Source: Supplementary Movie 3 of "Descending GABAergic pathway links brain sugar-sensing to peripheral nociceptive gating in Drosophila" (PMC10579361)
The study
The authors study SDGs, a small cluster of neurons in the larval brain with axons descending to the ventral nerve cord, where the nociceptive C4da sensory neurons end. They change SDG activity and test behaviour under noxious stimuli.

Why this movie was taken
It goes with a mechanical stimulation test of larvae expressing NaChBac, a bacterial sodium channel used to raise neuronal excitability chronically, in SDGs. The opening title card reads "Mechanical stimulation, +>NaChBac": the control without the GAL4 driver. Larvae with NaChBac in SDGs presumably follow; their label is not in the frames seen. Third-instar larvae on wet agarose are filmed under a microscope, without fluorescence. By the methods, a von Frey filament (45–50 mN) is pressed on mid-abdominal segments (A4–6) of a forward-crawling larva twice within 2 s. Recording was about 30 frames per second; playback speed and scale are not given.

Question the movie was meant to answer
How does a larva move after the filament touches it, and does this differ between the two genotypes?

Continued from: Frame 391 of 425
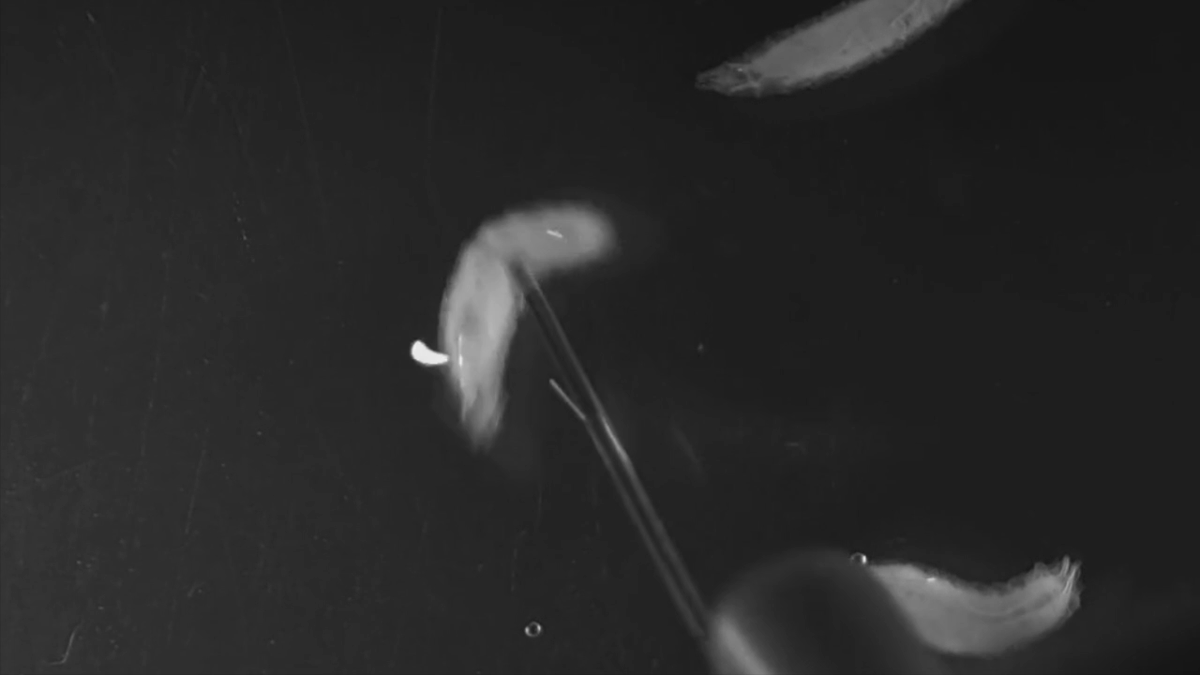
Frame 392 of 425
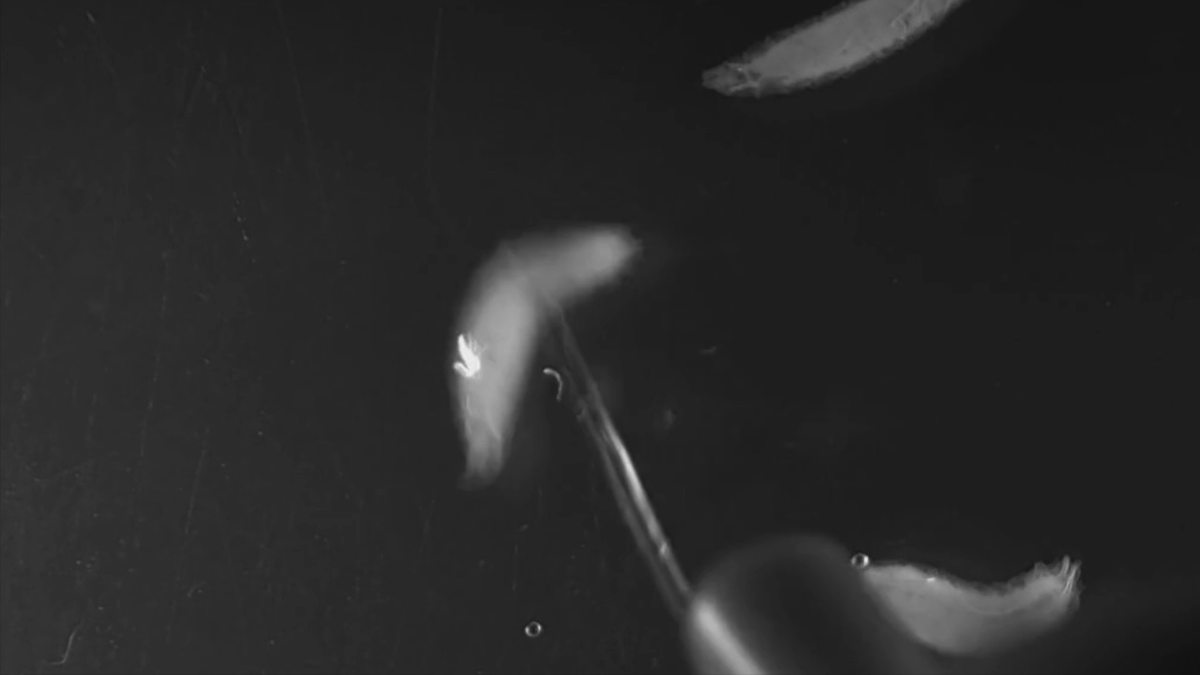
The SDGs>NaChBac larva is still moving with the filament rather than mounting an escape. Its midbody follows the tip as the filament backs off, and both halves of the body lose focus together, so the animal has probably lifted off the agarose, held to the tip by the water film on its cuticle. A body hanging this way has little grip, so its posture says less about motor drive than it would on the substrate.

Even so, the bend opens slightly instead of tightening: the presumed head half swings a little outward, and the opposite end lengthens and tapers. Elastic recoil as the load falls could do this alone, though some muscle extension is possible. The control's C tightened on release, so this again fits excitable SDGs limiting recruitment of the bend circuit. One frame is too short to exclude a delayed response, and because blur hides the dark internal spot, rotation cannot be judged.

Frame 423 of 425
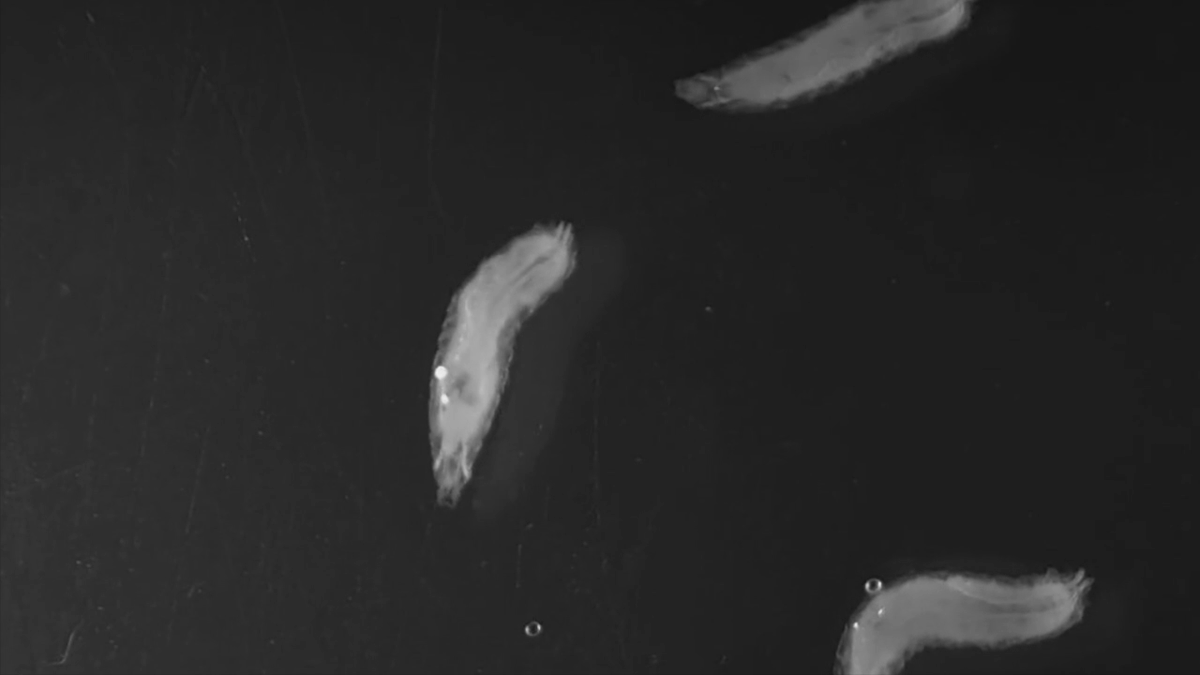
The SDGs>NaChBac larva ends without mounting escape, even once the filament lets it go. Back in focus on the agarose, it holds a moderate arch that opens gradually instead of tightening into a C, as the head and tail shift outward. This slow straightening probably includes active muscle control, although a full forward peristaltic wave is not visible.

The paired pale structures behind the head, probably anterior tracheae, stay on either side of the midline, and the dark internal spot remains in view, arguing against rolling. When the tip sits just ahead, the head briefly becomes blunt, then extends again; this could be mild touch-evoked withdrawal or ordinary probing.

The control's C tightened after release, so this outcome fits overexcitable SDGs suppressing the route from C4da input to the bend-and-roll circuit. One neighbour advances headfirst, fitting preserved locomotion. Still, one larva per genotype cannot establish response frequency, locate the suppression, or exclude developmental compensation or driver effects.

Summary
C4da neurons detect harsh pressing and, from other work, recruit Basin and Goro neurons to replace crawling with C-bending and rolling [PMC5869015]. SDGs descend to where C4da axons end, so they can adjust this switch. The control larva (+>NaChBac), extended at frame 60, bends into a C after the first press and rocks over and back about its long axis (60–115). A second bout follows a new touch at about 126 and a press (115–154). Its C tightens further as the filament leaves, and the body makes about one full roll while bent (154–201). The bend then switches sides, tail first (198–206), and the front straightens while the rear stays hooked (206–222).

The SDGs>NaChBac larva draws its tail forward before and during a first light contact (280–304). Two firm presses fold it around the tip, probably passively. It opens after the first (about 330–332), advances at both ends (332–358), is pressed again and probably lifted (376–392), then gradually straightens (392–423). Its circuit probably receives strong input without clearly starting escape.

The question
The movie answers in part. The control larva bends strongly after contact ends and rolls: its tracheal trunks pass over the outer flank, stay hidden and return from the concave side (154–201). The SDGs>NaChBac larva opens its body after release and resumes crawling-like advance (332–358), then straightens (392–423). The dark dorsal stripe along its rear tilts but never passes underneath in the clear views, so it does not roll. The difference fits excitable SDGs suppressing the route from C4da input to escape. Deep folding and displacement under the filament argue against a simply weak press, and movement before and after against paralysis. In Supplementary Movie 2, a larva with silenced SDGs also folds under the filament but then holds a C-bend and moves sideways after release, so folding itself does not prevent escape. However, one poked larva per genotype, unequal contacts and no GAL4-only control leave response frequency and site of suppression open. NaChBac can also lower excitability in some fly neurons [PMC12487611], so raised SDG firing is assumed, not seen.

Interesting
1. The control completes about one roll in some 45 frames, then reverses its bend from the tail forward (154–206). The roll would match the 1.6 s cycle seen in other work [PMC13615696] if playback is near 30 frames per second; the reversal is less expected. I am confident of both movements, less of the cause of the reversal, since recoil could help. Brief optogenetic C4da activation with left–right motor neuron calcium imaging would test whether drive switches sides segment by segment.

2. The control's front leaves the bend before its rear (170–198, and again 206–222). Anterior segments may regain exploratory control first, or the tail may simply grip the agarose. Confidence is moderate for the sequence, low for the mechanism. Segmental imaging in isolated nerve cords, where grip is absent, would separate these.

3. Under the press, the SDGs>NaChBac larva probably keeps moving its mouthparts (322–332), and an unpoked neighbour holds a deep bend (280–332). Raised SDG excitability may spare head movement and bending while blocking their use in escape, or may alter steering. Confidence is low. Blind tracking of unpoked larvae with both parental controls, plus acute SDG activation, would help.

